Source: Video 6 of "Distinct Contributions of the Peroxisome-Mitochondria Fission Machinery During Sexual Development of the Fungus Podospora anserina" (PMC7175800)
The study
The authors delete the genes for DNM1, a dynamin-related protein, or FIS1, its membrane receptor, in this filamentous fungus. They then examine mitochondria and peroxisomes in growing hyphae and through sexual development.

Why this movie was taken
It is part of the description of mitochondria in hyphae of the mutants. It shows one growing Δdnm1 hypha. Mitochondria are labelled by IDH1-mCherry (red), a mitochondrial isocitrate dehydrogenase tagged at its own chromosomal locus. Top panel: IDH1-mCherry alone. Bottom panel: the same field, mCherry merged with bright field (grey). Live confocal imaging, 63x objective, of colonies grown 24 h at 27°C on M2 agarose; both channels were collected simultaneously. The printed clock is in min:sec and runs from 0 to 07:43 over 217 frames (about 2 s per frame if evenly spaced). Scale bar 5 µm. The paper does not say whether frames are single planes or projections.

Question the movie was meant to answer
What shape and arrangement do mitochondria have in a growing hypha without DNM1, and how, if at all, do these change over time?

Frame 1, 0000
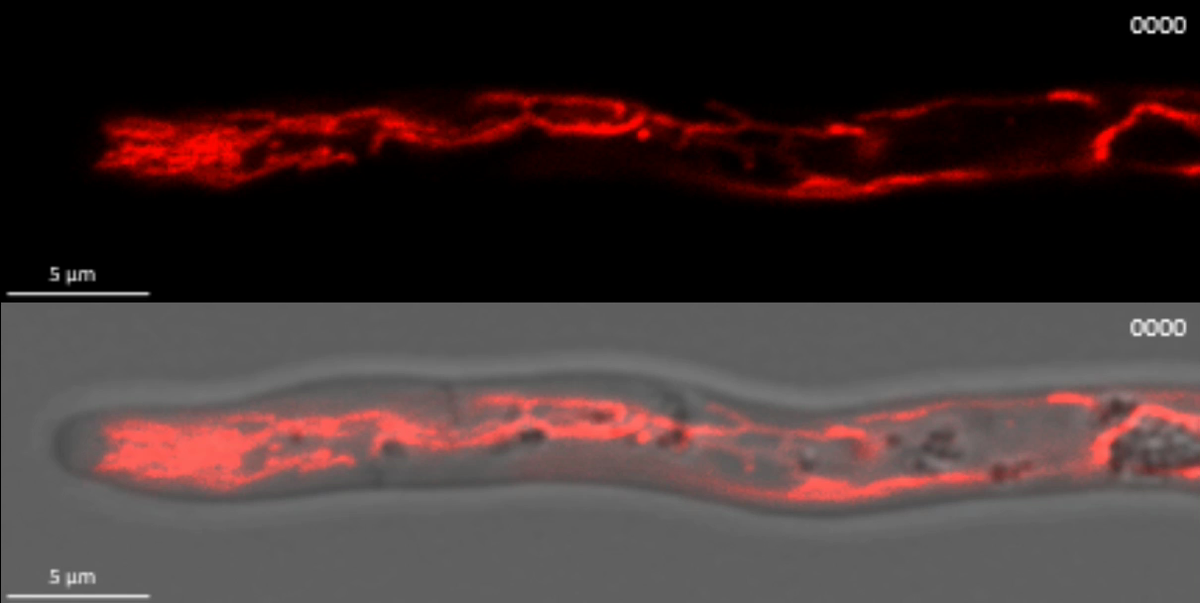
This leading hypha of *Podospora* grows at its apex, where secretory vesicles deliver membrane and wall material while cytoplasm and organelles follow the advancing tip. Its mitochondria, reported by matrix IDH1-mCherry, normally balance fusion against fission. From work in yeast and other fungi, FIS1 helps recruit DNM1 to the outer membrane, where the dynamin assembles into rings that constrict and cut the tubule. With *DNM1* deleted, fusion should go largely unopposed, so the movie asks what form the mitochondria take and whether a network that can hardly divide can still be moved and reshaped as the tip extends.

At the start, the mitochondria are long, looping tubules, as expected when division is impaired. They crowd into a tangle just behind the apex but leave roughly the last micrometre and a half free, probably space occupied by the vesicle supply and actin of the growth machinery. Farther back they thin into a few strands, some pressed along the cell cortex, others bending around clear or granule-filled regions that are probably vacuoles. Overlapping tubules cannot be resolved in the tangle, so whether it is one connected network remains open. Growth and mitochondrial movement cannot be judged from a single frame.

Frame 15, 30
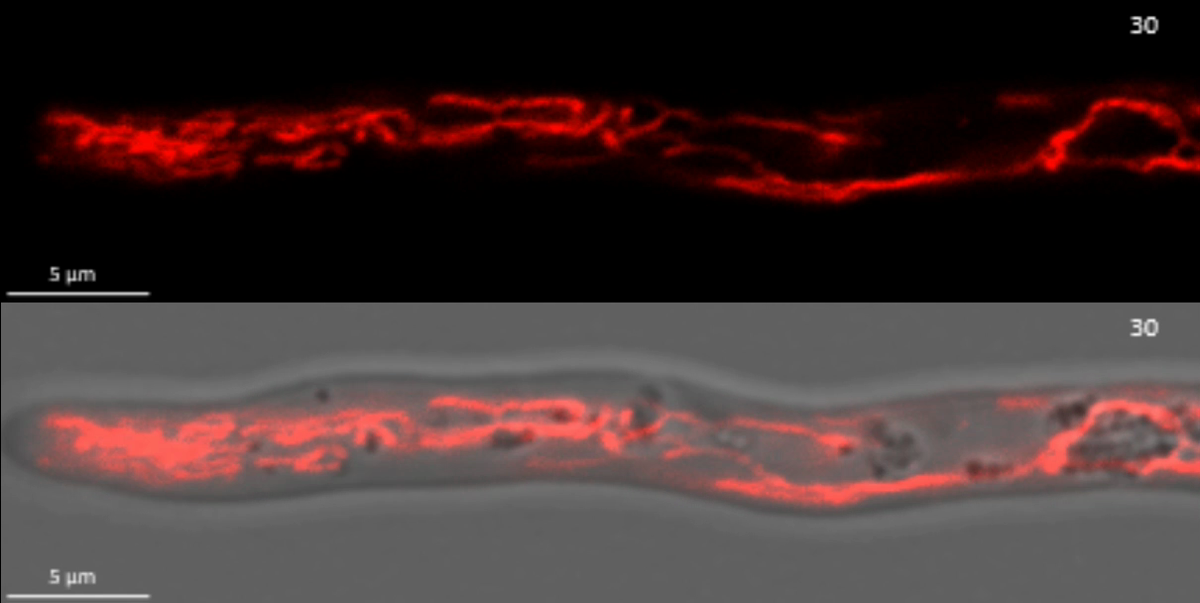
The hypha is extending at its apex and its mitochondria are moving forward with it. The tip advances nearly 2 µm in 30 s, while the bends in the wall behind it stay put, so growth is confined to the apex. The front of the mitochondrial tangle moves about as far, keeping the clear apical gap. Well behind the tip, the tubule arching around the granule-filled region and the granules themselves also shift forward, suggesting that cytoplasmic flow carries organelles together, though motor-driven transport could contribute.

The movement is uneven. Tubules at the back of the tangle and the thick cortical strand lag, so the tangle lengthens and loosens, perhaps because those tubules are tethered or dragged along the cortex. Losing DNM1 has therefore not frozen the network: long tubules still slide and bend. A gap opens near the back of the tangle, but a tubule leaving the focal plane or pulling apart from its neighbour would look the same, so this is not evidence of division.

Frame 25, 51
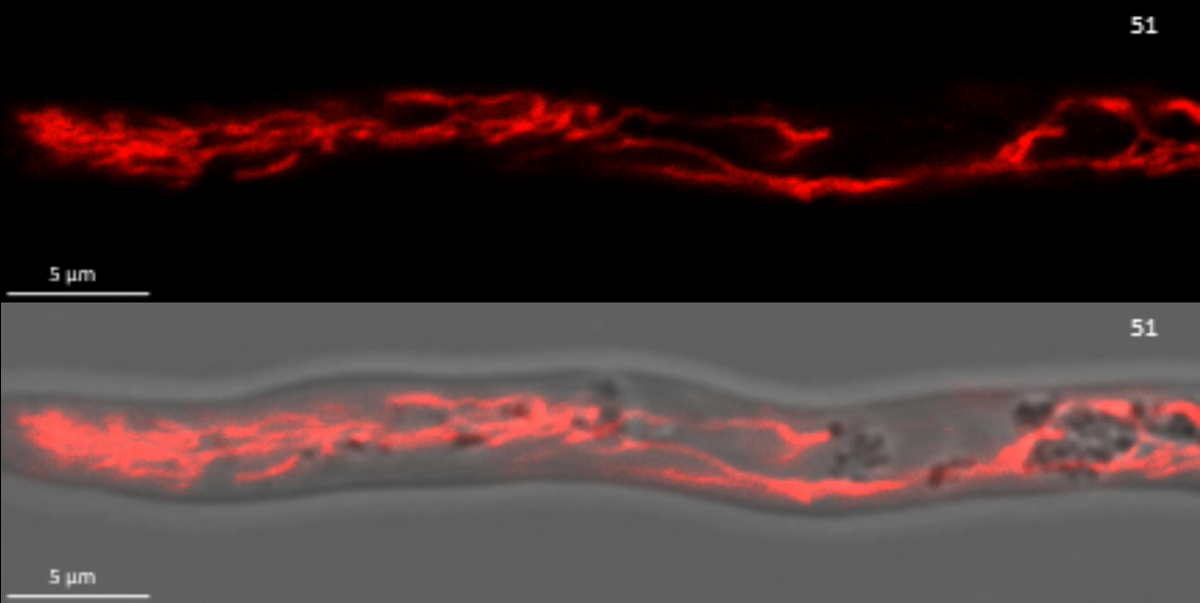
The hypha's contents keep moving toward the apex. The tip itself has now left the field, so growth and the apical gap can no longer be followed, although the wall bends behind it stay fixed. The mitochondrial front advances by a little under 1 µm in 21 s, and the granule clusters farther back by slightly more, which again fits shared cytoplasmic flow plus possible motor transport. The thick cortical strand that lagged earlier also shifts forward, so any tether to the cortex must be loose or temporary.

The tubules reshape as they travel. The free-ending tubule beside the granule cluster becomes forked, the cortical strand develops a sharper kink, and the arch around the granule-filled region gains a blunt side limb. Branching or partial unbundling could explain these forms, as could tubules tilting through focus. Continuous tubules again span the back of the tangle, further weakening a reading of the earlier gap as division. No clear division is visible, and the long tubules remain mobile without DNM1.

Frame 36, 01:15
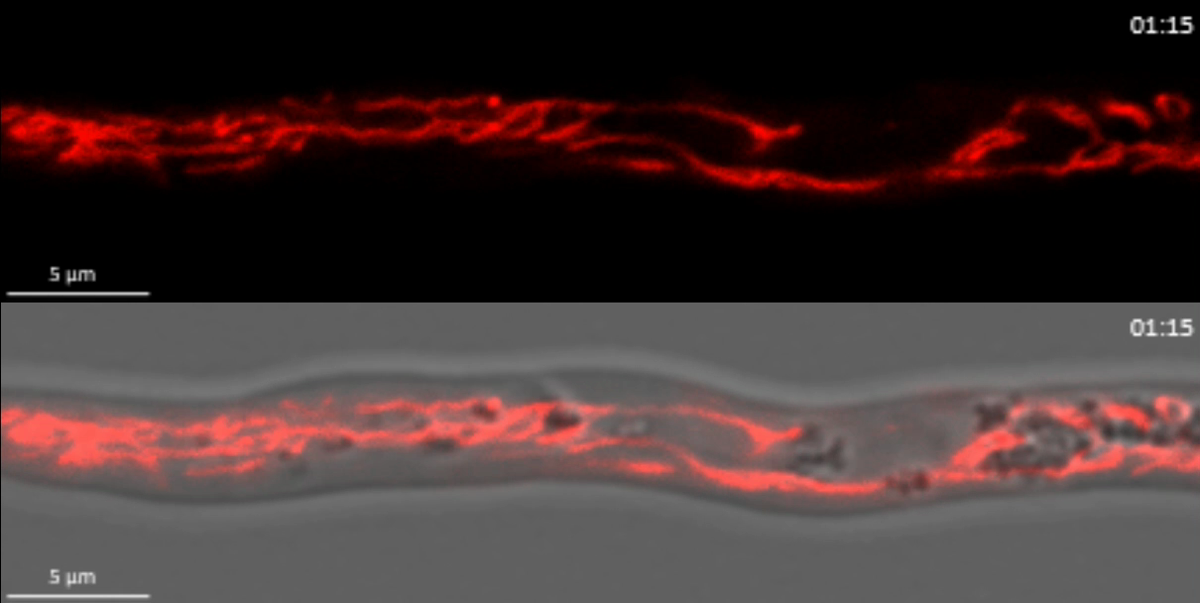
The mitochondria keep moving toward the apex without DNM1, but unevenly. Over 24 s the granule-rich region farthest back advances about 1.5 µm and the forked tubule about 1 µm, while the end of the thick cortical strand gains only roughly half a micrometre. Cytoplasmic flow probably carries most of the contents, with drag or transient attachment slowing the strand at the cortex. As the strand slides, its sharp kink relaxes into a smooth curve, so the long tubule remains flexible.

The fork keeps its shape as it travels, which favours a lasting branch or two closely paired tubules over a brief tilt through focus. Between the cortical strand and the tubules behind it the signal falls to a faint trace, even though the rear is catching up. Stretching is therefore unlikely; the link has probably left focus, and division is not shown. The arch around the granules now looks broken into limbs, with a small ring behind it, which could be a curled tubule or a loop seen in section.

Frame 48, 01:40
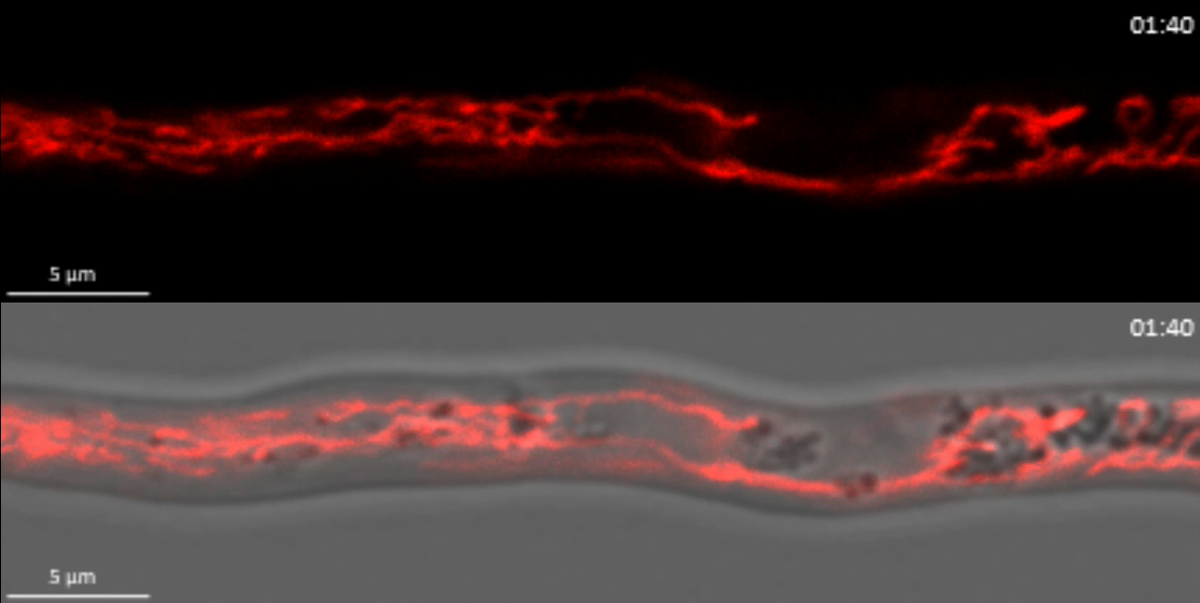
The mitochondria are still being carried toward the apex, and the cortical strand now keeps pace. Over 25 s its trailing end advances about 1.6 µm, against 1 to 1.5 µm for the neighbouring granule cluster and the ring behind it, so the earlier lag was temporary. The tubules behind the strand catch up, and the faint stretch between them narrows to almost nothing. That supports a link lying out of focus rather than a division, although two separate ends drawing together would look similar.

The fork loses one prong as its tubule bows toward the wall, and a faint haze now joins it to the strand below. The missing prong may have tilted out of focus around the clear compartment, which weakens my case for a stable branch in this plane. Farther back, a separate limb slides up to the broken arch and meets it, by contact or possibly fusion. The ring persists, so it is a real curled or looped mitochondrion.

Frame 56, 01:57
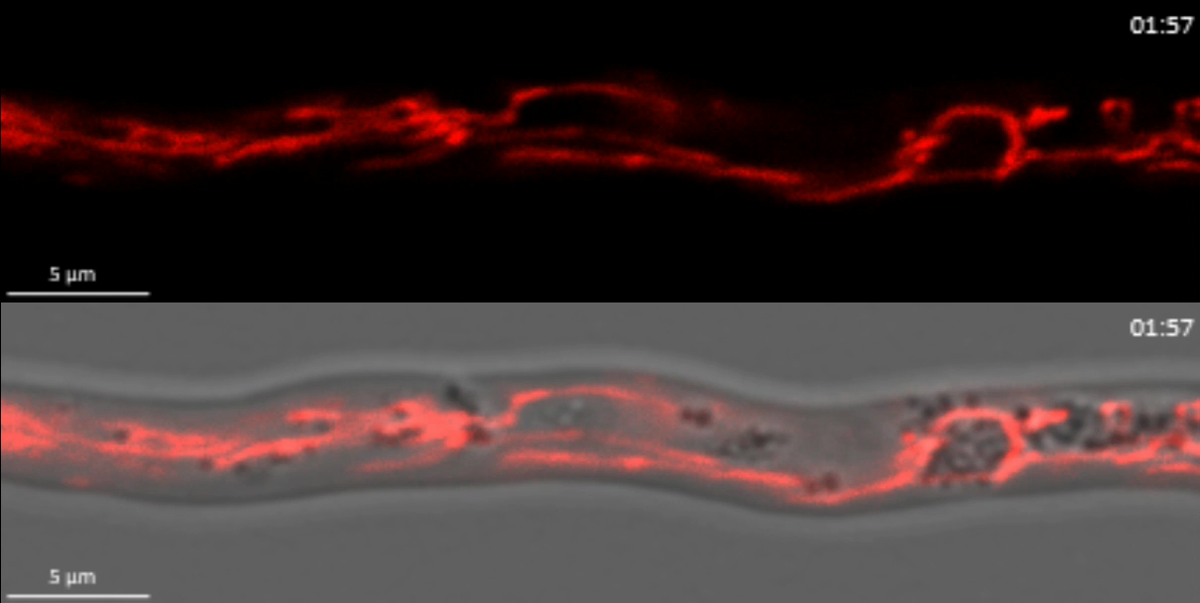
The whole cytoplasm surges toward the apex at the end of this interval, carrying the mitochondria with it. From about 01:52 to 01:57 granules in the middle of the view speed up to roughly 0.17 µm/s and those farther back, in the last seconds, to about 0.12 µm/s, against about 0.05 µm/s just before. A simultaneous burst over such a length suggests a brief rise in flow, though its cause is not shown. The forward contents still outrun the rear: over 17 s a dark granule beside the tangle advances about 2 µm, the ring about 0.7 µm and most rear granules about 0.9 µm. The bowed tubule bends sharply around the clear compartment and briefly carries two swellings around 01:53; its visible end draws forward, then fades, so it probably wraps the compartment and leaves focus.

The cortical strand now runs forward as long, nearly parallel tubules where signal was faint before, again pointing to focus rather than division.

During the surge the broken arch becomes a nearly complete hoop around the granules, which suggests a pliable tubule draped over that compartment. A narrow gap now separates the hoop from the limb that met it, weakening my fusion suggestion. The ring looks less closed, probably tilting or uncurling.

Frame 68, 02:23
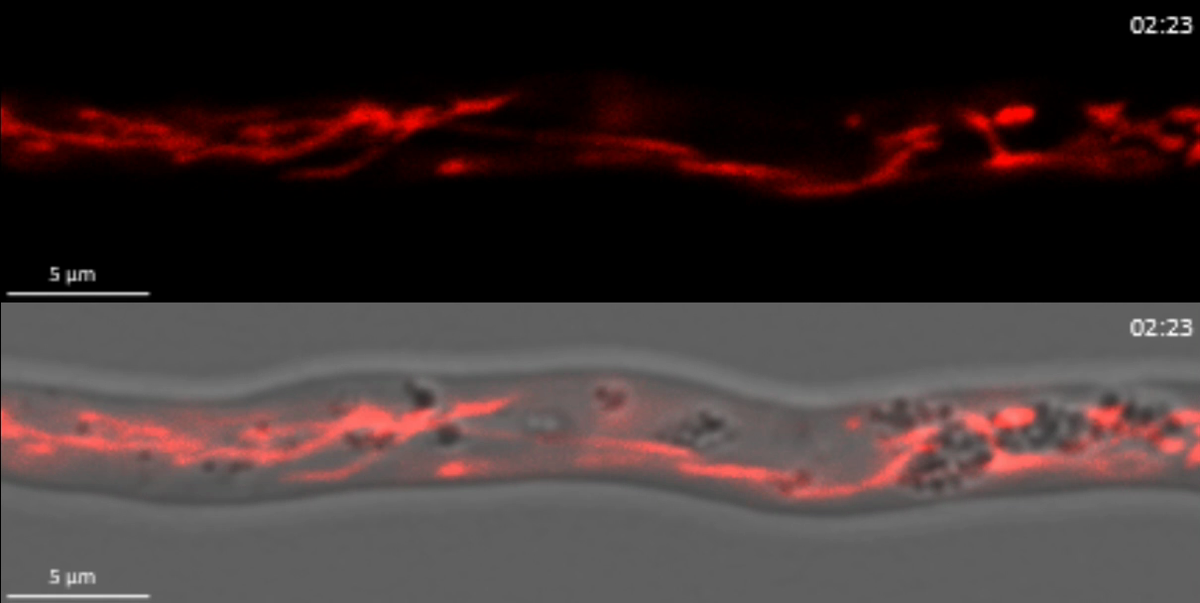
The mitochondria of the cortical strand bead for a moment and recover, twice, while the cytoplasm drifts toward the apex. At 02:02 a stretch of several micrometres breaks up visually into knots and short gaps, is smooth again about 2 s later, beads once more between about 02:08 and 02:13, and is smooth by 02:17. The rest of the strand, the hoop and the clusters around it change little, so this is local. Recovery within one or two frames is too quick for division followed by refusion of every piece; reversible constriction is more likely, and twisting of paired tubules could contribute.

Neighbouring organelles move at different speeds. In 26 s the dark granule by the tangle gains about 1.3 µm and the cluster behind the clear compartment about 1.7 µm. A single granule between them gains about 3 µm, mostly early, while the granules inside the hoop move barely 0.6 µm. Bulk flow alone would not easily give such differences side by side, so motor transport on some cargo, or tethering of others, looks more likely.

The tubule over the clear compartment fades within seconds, leaving a hook that straightens into a tapered prong, while a haze remains, so the rest probably lies out of focus. The hoop opens at its top, probably by tilting or sliding off. Its rear limb now forms a Y with the limb behind, reviving contact or fusion as possibilities. The ring shrinks to a compact body, perhaps a loop seen end-on.

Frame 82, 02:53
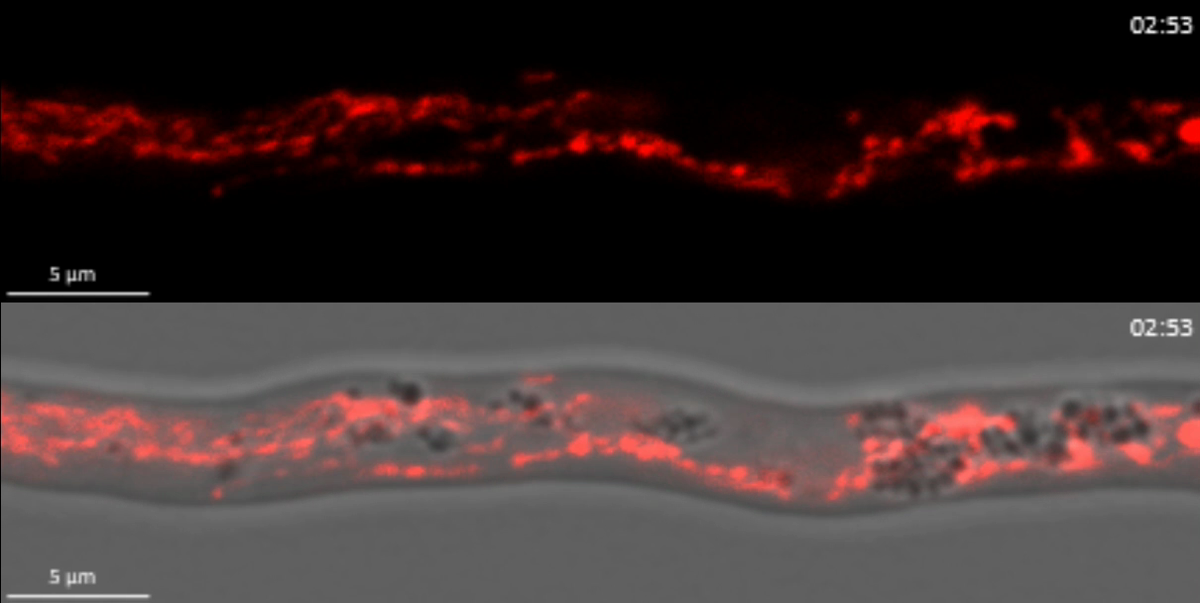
The mitochondria turn beaded along the whole visible hypha twice without DNM1, recovering in between. From about 02:30, most clearly at 02:34, the tubules of the tangle and cortical strand are rows of swellings joined by faint or invisible necks. By 02:38 they are smooth again, with long strands along the former courses, and stay so until about 02:43; from 02:47 beads return, now also in the limb beside the hoop, and persist at 02:53. The bright-field image does not lose or gain focus in step, so this is a change of mitochondrial shape. Such rapid recovery argues for reversible constriction ("pearling") rather than complete division followed by wholesale refusion, though the necks are too faint to prove continuity.

The nearly simultaneous change along the hypha suggests a shared trigger. In *Aspergillus nidulans*, mitochondria lacking this dynamin or its receptor also constrict transiently, far more often with hydrogen peroxide, and a calcium chelator blocks that induced response (PMC9410301). In human fibroblasts with impaired fission, laser light alone causes reversible pearling (PMC11853634). Calcium, oxidative stress and imaging stress are therefore all candidates here; none was measured.

Forward drift is slow and uneven: the dark granule by the tangle gains under 0.5 µm and most rear granules about 0.8 to 1.2 µm in 30 s. The previously fast granule advances about 3 µm, strengthening the case for its selective transport. A large, bright mitochondrial body begins to enter from behind at the end of this interval.

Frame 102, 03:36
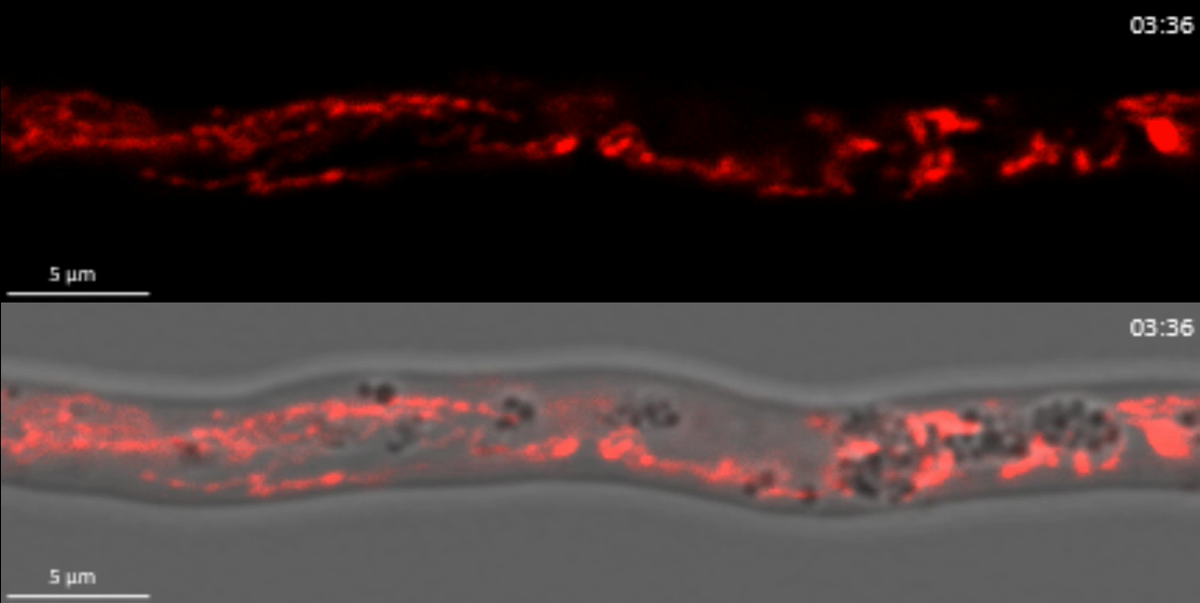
The mitochondria flicker between beaded and smoother forms once more, then settle into a lasting beaded state. They partly smooth from about 02:55, bead sharply at 03:02, partly smooth again by 03:06, and from about 03:10 are beaded along the tangle, cortical strand and rear limbs through 03:36. The smoother phases are now incomplete, so whatever drives the constriction probably persists or recurs faster than the tubules recover. At 03:36 forward tubules look more continuous than those behind the hoop, which remain short pieces.

Two breaks deserve caution. The smooth limb joining the hoop to its rear neighbours vanishes between 03:15 and 03:21, leaving a compact body and separate pieces. A gap in the cortical strand, present by 03:30, is still open at 03:36 between swollen ends, one ring-like. DNM1-independent scission is possible, but so are thin necks or links out of focus; haze near the lost limb favours the latter there.

The large, bright mitochondrial body, at the rear edge of the view at 02:53, is wholly in view by about 03:10. It is rounded and more than 1 µm across, a swelling or tight cluster; the signal is saturated there, so its inside cannot be seen. Most contents drift forward only about 1 to 1.3 µm in 43 s, so transport remains slow.

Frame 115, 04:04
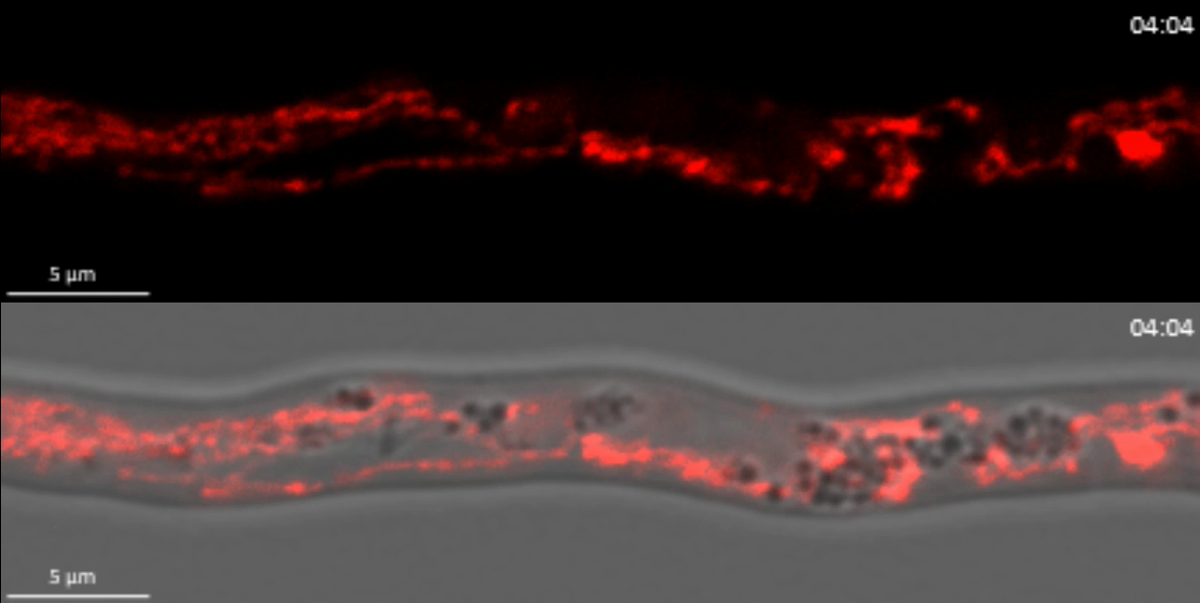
The mitochondria reconnect behind the growing tip, which weakens the case for division at the cortical gap. The strand's swollen ends draw together from 03:40 and form a nearly continuous beaded line by 03:55. The ring-like end opens into a smooth tubule, so it was probably a curled or tilted tip. At 04:04 a thin thread reaches almost to the thick segment, leaving only a faint break. Behind the hoop, separate pieces become linked by a fine thread between 03:55 and 04:04. Hidden necks refilling or returning to focus would explain both changes; fusion of pieces that had truly separated, unopposed by DNM1, also remains possible.

Beading persists along strands that now look joined, as expected if pearling leaves tubules connected. The large mitochondrial body moves forward about 0.9 µm without dividing or unravelling, so it is a lasting swelling or cluster. Most granules advance 0.8 to 1.6 µm in 28 s, so forward drift has picked up modestly.

